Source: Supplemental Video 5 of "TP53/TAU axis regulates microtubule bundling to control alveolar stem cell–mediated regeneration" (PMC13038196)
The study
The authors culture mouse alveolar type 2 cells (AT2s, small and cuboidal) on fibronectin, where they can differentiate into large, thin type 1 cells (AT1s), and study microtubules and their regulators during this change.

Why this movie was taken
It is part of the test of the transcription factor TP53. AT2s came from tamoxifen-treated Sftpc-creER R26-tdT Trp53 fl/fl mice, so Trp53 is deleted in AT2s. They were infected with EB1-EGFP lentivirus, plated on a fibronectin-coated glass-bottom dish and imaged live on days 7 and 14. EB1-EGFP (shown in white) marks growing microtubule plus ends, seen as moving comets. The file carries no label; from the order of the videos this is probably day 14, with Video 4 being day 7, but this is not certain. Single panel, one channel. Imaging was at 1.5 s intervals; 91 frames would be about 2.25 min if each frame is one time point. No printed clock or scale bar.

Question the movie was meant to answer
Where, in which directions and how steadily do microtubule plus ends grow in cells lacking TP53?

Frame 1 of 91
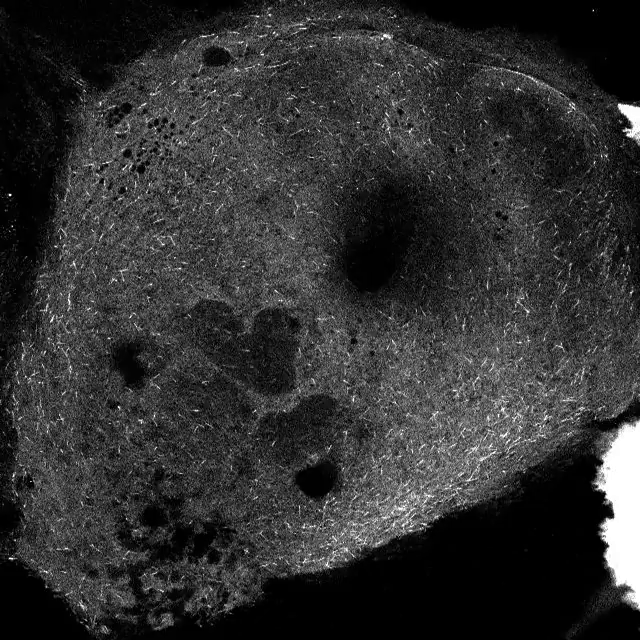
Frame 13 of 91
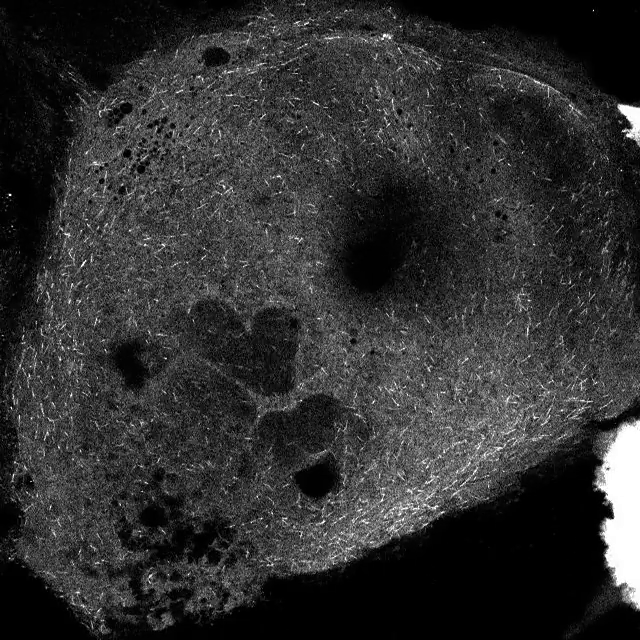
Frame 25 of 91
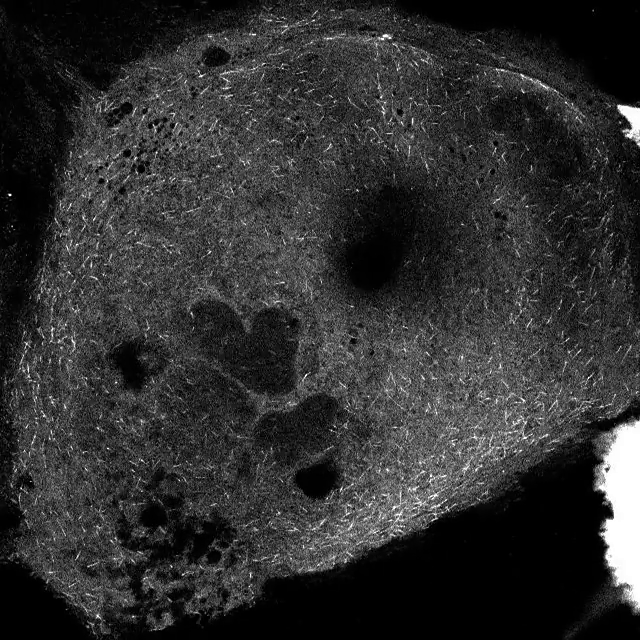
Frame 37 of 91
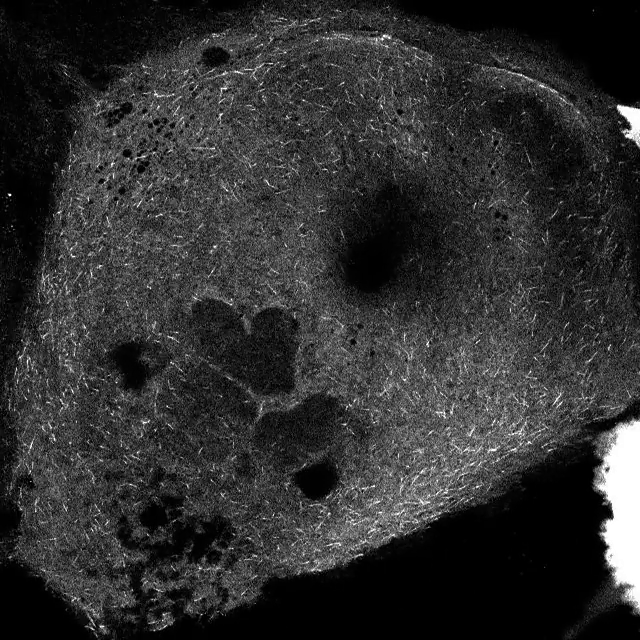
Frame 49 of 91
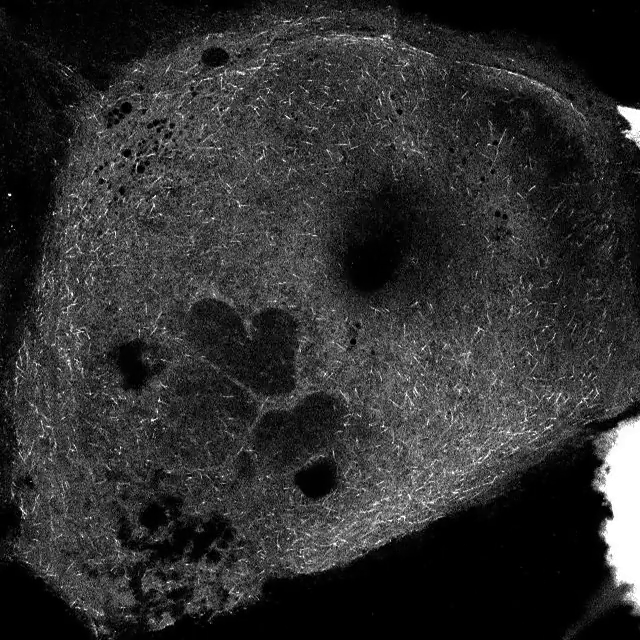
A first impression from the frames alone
Several nuclear-like compartments packed edge to edge in one very large Trp53-deleted cell. At least three EB1-poor compartments with separate, increasingly sharp outlines are divided by a thin EB1-containing seam that lasts the whole movie. One is deeply notched and another is kidney-shaped. No plasma-membrane boundary crosses the cytoplasm between them, and the growing-tip field is shared. Established knowledge: p53 restrains proliferation after failed division, so its loss can permit multinucleate or polyploid cells. Inference: this cell may be multinucleate, which would complicate reading its size and microtubule layout as differentiation alone. The earlier notes report about four nuclei in the Video 4 cell, so this may recur in the genotype. One folded nucleus remains possible.

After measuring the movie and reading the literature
Lung cell lacking p53 holds several nuclei
One very large lung cell lacking the p53 gene appears to hold at least three nuclei pressed together, two of them notched, which the paper itself reports in general terms ("more than 2 nuclei") and shows with stained images of other such cells.

What could not be tested comes first. This movie has no DNA or lamin stain and no depth, and the control movies do not resolve nuclei. That these bodies are nuclei, that they are separate in three dimensions, and that p53 loss caused them are therefore inferences. The count is one cell here and two of two mutant cells filmed.

The cell holds three EB1-poor bodies: a heart, a paler body at its lower left and a kidney. They are not vacuoles: voids in the same cell read about 1 grey level, the bodies 20 to 38, cytoplasm about 95. Bright bands lie between all three pairs in all 91 frames. Time-averaged, they stand 1.71, 2.42 and 3.49 times above the brighter neighbour, where the highest of 300 clean cytoplasm profiles is 1.42. The same test finds no band inside the heart below its notch (1.11) or inside the kidney (1.05), so each is one notched body in this plane. In Video 4 it finds three bands of four clearly; the fourth is weak at 1.29.

Some measurements count against the reading. The pale body's interior is uneven (1.30) and its outer edge never closes, so it is the least certain nucleus. Sharpening of the outlines is uneven and is probably slight focus change.

The best explanation is a multinucleate cell. A single nucleus folded out of plane remains possible but unlikely.

The source paper already reports this. It states that mutant cells "exhibited more than 2 nuclei" and cites p53 work on gamma-tubulin and cytokinesis. Fig. 5B shows a mutant cell with about four DAPI lobes, and another with packed lobed bodies that carry no DNA stain. By eye, this very cell is the Day 14 panel of Fig. 5E after a quarter turn, which also supports the day-14 label.

Binucleate control cells appear in Fig. 1, so two nuclei alone do not mark the mutant, and I found no counts for either genotype; the Supplemental data were not available. The cause is open: p53 is activated after failed cytokinesis in other cells, yet p53 loss did not change mitotic entry of tetraploid fibroblasts or keratinocytes. Two minutes of one colour cannot separate failed division from fusion.

What remains is nuclear shape, in one cell, and a size difference resting on one nucleus per day. The finding is real, reasonably read, and already in the paper.

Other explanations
1. One folded or multilobed nucleus joined out of plane: about 0.07. For: heart and kidney are notched; single plane; in Fig. 5B the left two DAPI lobes touch and may be one notched nucleus. Against: bands between all three pairs in every frame. Untestable without z.
2. Vacuoles or thin cytoplasm: below 0.03 for heart and kidney, about 0.1 for the pale body. Against: voids read about 1, these bodies 20-38. For the pale body: open edge, internal ratio 1.30.
3. Two overlapping cells: about 0.02. No membrane boundary seen between the bodies in time averages, judged by eye.
4. Multinucleation as a feature of this culture rather than of Trp53 loss: open. Control cells in Fig. 1C (days 5, 9) and Fig. 1E (day 5) show two nuclei; Fig. 1F probably so. Only "more than two" separates genotypes in print, and I found no counts.
5. Fusion rather than failed cytokinesis: untestable in about 2 min of one colour.

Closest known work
Nearest: PMC13038196 (source; opened in part). Same genotype, culture and phenotype; apparently the same cell in Fig. 5E. Left as new: only nuclear shape and packing in this movie.
PMC5287111 (opened in part): PIDDosome activates p53 and arrests tetraploid cells after failed cytokinesis; other cells, no AT2s.
PMC3208627 (opened in part): p53 loss in tetraploid MEFs and keratinocytes raises multipolar mitosis but not mitotic entry; speaks against a simple p53 block.
PMC554097 (abstract opening only): argues against a p53 tetraploidy checkpoint.
PMC5343895 (abstract opening only): p53 loss is widely accepted as permissive for multinucleated giant cells; irradiated tumour lines.
PMC8616483 (word search only): p53 in alveolar stem cells; no match for multinucle, binucle, polyploid.

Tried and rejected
Vacuole reading: rejected by intensity. Heart or kidney as two nuclei each: no internal band in the time average. Steady sharpening as nuclear change: uneven, focus simpler. Control movies as negatives: nuclei unresolved. First null: crossed holes or edges, replaced by a check. Automatic outlines in a check: box-clipped in the main movie and fused for three Video 4 bodies, not used, except one separated Video 4 nucleus (7774 px).

